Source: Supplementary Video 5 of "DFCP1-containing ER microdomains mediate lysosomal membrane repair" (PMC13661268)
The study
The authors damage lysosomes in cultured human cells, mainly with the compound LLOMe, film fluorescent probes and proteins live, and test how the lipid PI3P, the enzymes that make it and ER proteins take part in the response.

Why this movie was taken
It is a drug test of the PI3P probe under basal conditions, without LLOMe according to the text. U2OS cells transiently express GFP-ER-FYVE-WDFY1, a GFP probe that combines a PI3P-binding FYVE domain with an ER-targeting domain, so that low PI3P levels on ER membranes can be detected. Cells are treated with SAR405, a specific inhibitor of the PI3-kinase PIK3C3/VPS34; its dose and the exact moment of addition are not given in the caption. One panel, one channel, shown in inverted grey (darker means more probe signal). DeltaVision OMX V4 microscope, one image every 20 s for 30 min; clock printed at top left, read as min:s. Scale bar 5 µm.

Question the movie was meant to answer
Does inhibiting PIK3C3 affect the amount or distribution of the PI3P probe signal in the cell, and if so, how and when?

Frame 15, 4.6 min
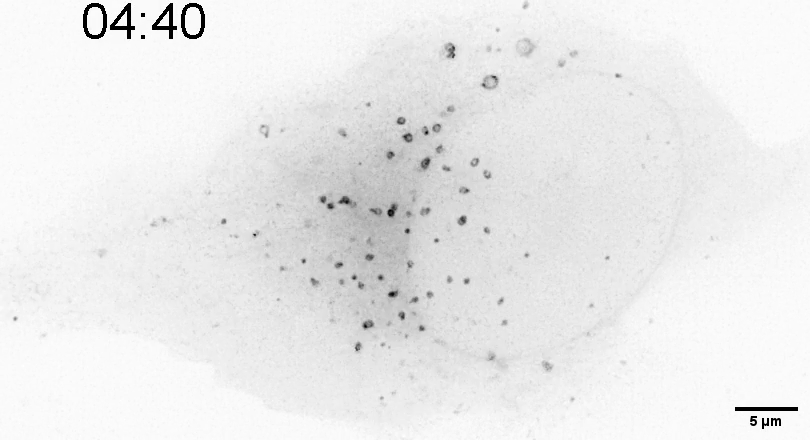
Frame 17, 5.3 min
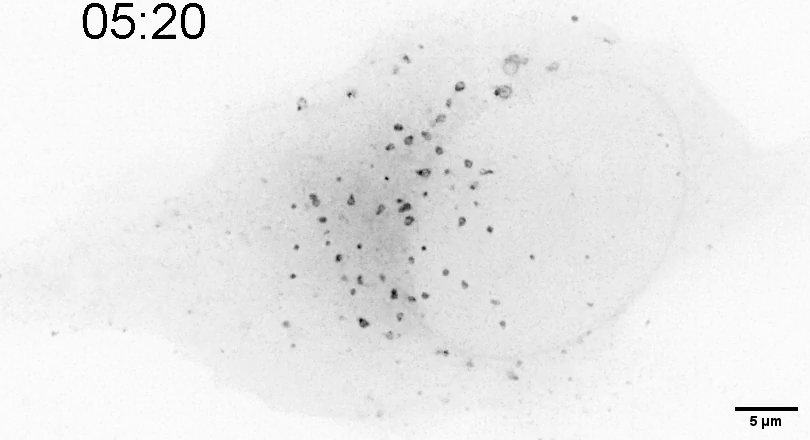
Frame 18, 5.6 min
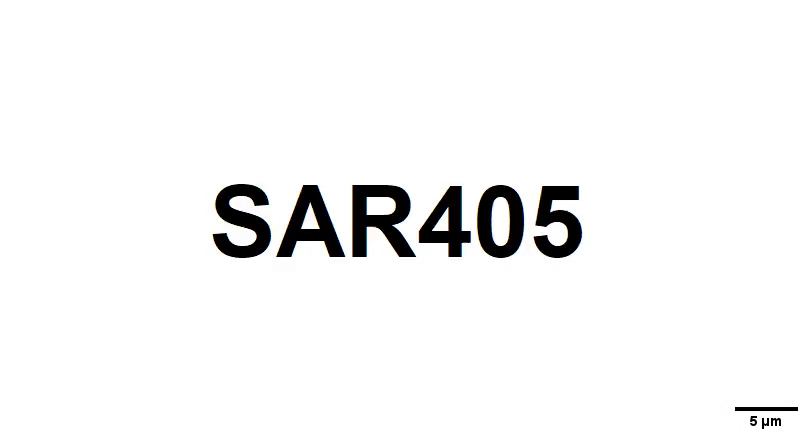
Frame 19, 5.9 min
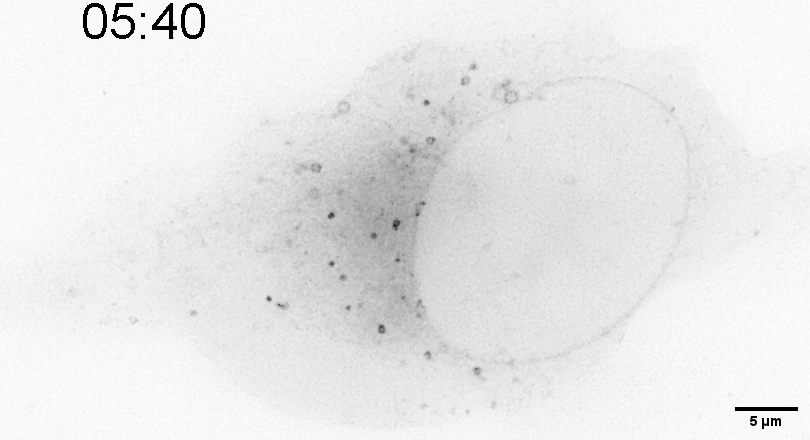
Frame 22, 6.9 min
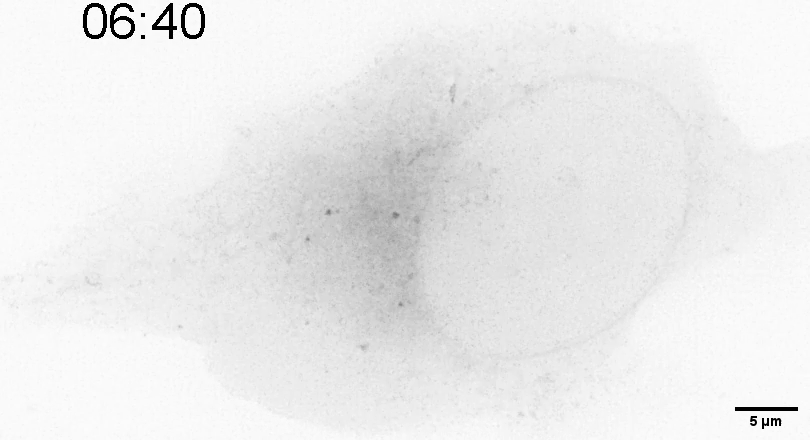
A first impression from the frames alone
Vesicular probe collapses within about a minute of clock time, implying that basal PI3P is rebuilt continuously. Frames: dozens of rings and puncta at 5:20 drop to about 20 clear ones at 5:40, a few at 6:20-6:40 and almost none at 7:20, after steady labelling from 0:00 to 5:20. Established: SAR405 stops PIK3C3 synthesis, while myotubularins and PIKfyve remove PI3P. Inference: the vesicles would turn over nearly their whole probe-detectable pool in about a minute, drug entry included. The clock may omit a pause at the card, and focus shifts at 5:40-6:20. The vesicles stay absent after focus returns at 6:40, so the loss is firm but its rate is not.

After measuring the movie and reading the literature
Blocking one enzyme empties PI3P vesicles within minutes
In one filmed cell, blocking the enzyme that makes the lipid PI3P was followed by loss of nearly all vesicle-bound PI3P probe within one to a few minutes, which fits constant remaking of the lipid and was already published for a similar inhibitor and probe in the same cell line.

What could not be tested comes first: there are no raw timestamps, no DMSO-only addition and no test of the enzymes that remove PI3P. The main movie is one cell and one drug addition.

PI3P marks endosomes. The movie asks what happens to a PI3P probe when its main kinase, PIK3C3, is blocked with SAR405. In this cell the loss is real. Spots number 114-147 before the card, 83 in the first frame after it, 27 a minute later and 17 at 7:20; spot signal falls 97.5% from 5:20 to 7:20. Of 35 bright spots left at 5:40, 26 are near background 60 s later, against 1-9 of 36 in seven pre-drug windows and 0-8 of 36 in Video 2.

Bleaching or display scaling do not explain it, because diffuse and nuclear signal rise at the same step. Focus moves and inflates the first drop. In Video 2 a focus dip also halves up to 20 of 36 followed spots, but its counts recover; here they never do. Vesicles persist in both movies where LLOMe is added, although LLOMe is not a neutral vehicle.

Video 6 gives one supporting event. At one lysosome pair the LLOMe-induced probe signal falls from 44.6 to 29.3 at the first frame after the SAR405 card and to 22.8 some 40 s later, while LAMP1 stays. That is a different, induced pool.

The rate is not established. Outline motion across the card equals 7-8 ordinary frames, suggesting a hidden pause of about one to two minutes, but focus change alone can inflate this measure. Fitted decay times of 12-18 s are biased short, as followed spots also fade without drug. 'One to a few minutes' is the fair statement.

The best explanation is ordinary: synthesis stops, PI3P is consumed, the probe leaves. Continuous rebuilding is a sound inference; the draining enzymes, and whether lipid falls as fast as probe, are untested.

The paper reports and quantifies the loss (Extended Data Fig. 1c,d), without a turnover claim in what I read; its figures were not supplied. The nearest paper I opened used live U2OS cells and another PIK3C3 inhibitor: GFP-2xFYVE left endosomes within 1 min, near maximally by 2 min, with controls. A second describes rapid dissociation of EEA1 and return after washout. Only the ER-targeted probe and SAR405 differ, and that experiment is the source paper's own. The finding is true but known, so the score is low.

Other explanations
1) Focus shift as sole cause (3%): focus does change at 5:40-6:20 and must inflate the first step. Against: spots still absent after the plane changes again, and in Video 2 a focus dip removes about 35% of counts, which then recover. For: in that dip up to 20 of 36 followed spots also halve, close to the 28 of 35 here; the clearer difference is reaching background (8 of 36 vs 26 of 35).
2) Bleaching/display scaling (<1%): diffuse and nuclear signal rise at the same step.
3) Medium/vehicle addition (3%): 2 of 2 LLOMe additions keep vesicles, but LLOMe can itself add PI3P and no DMSO-only movie was seen.
4) Hidden pause at the card (about 70%): affects rate only; evidence both ways.
5) Threshold-like probe release with PI3P only partly depleted: not excluded.

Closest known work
Nearest, opened: PMC4209782 (Bago 2014). Same: U2OS, live imaging, PIK3C3/VPS34 inhibitor (VPS34-IN1 1 uM), FYVE probe leaves endosomes, 'within 1 min', near maximal within 2 min, with no-inhibitor and class I inhibitor controls; it also states that myotubularins rapidly dephosphorylate PI3P. (Its Fig. 4 legend says images start at 1.5 min, so its '1 min' is itself approximate.) Different: inhibitor and probe without ER domain. 
Opened: PMC8946653: VPS34-IN1, SAR405 as confirmation at 4 h; depletion within 1 min cited from the above; a pool of EEA1 dissociates rapidly and returns within minutes of washout. 
Not opened, abstract only: PMC3789715, Vps34-independent pool about 35% in knockout fibroblasts. 
Left as new: only the ER-targeted probe with SAR405 at 20 s sampling, and the paper itself presents that experiment.

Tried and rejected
Correction to my first report: I had called Video 6 uninformative; scanning for cards found a SAR405 card at frames 74-78. Also dropped: tau of 12-19 s as an estimate of turnover, because controls show tracking loss. Vesicle identity across the card: 36-44% positional matches vs 27% chance and 78% at one ordinary frame, too weak. Outline motion as a precise clock: focus-sensitive. Figures not supplied. Seven searches (18, 19, 25, 26, 31-33) found no seconds-scale PI3P half-life paper; limited search.

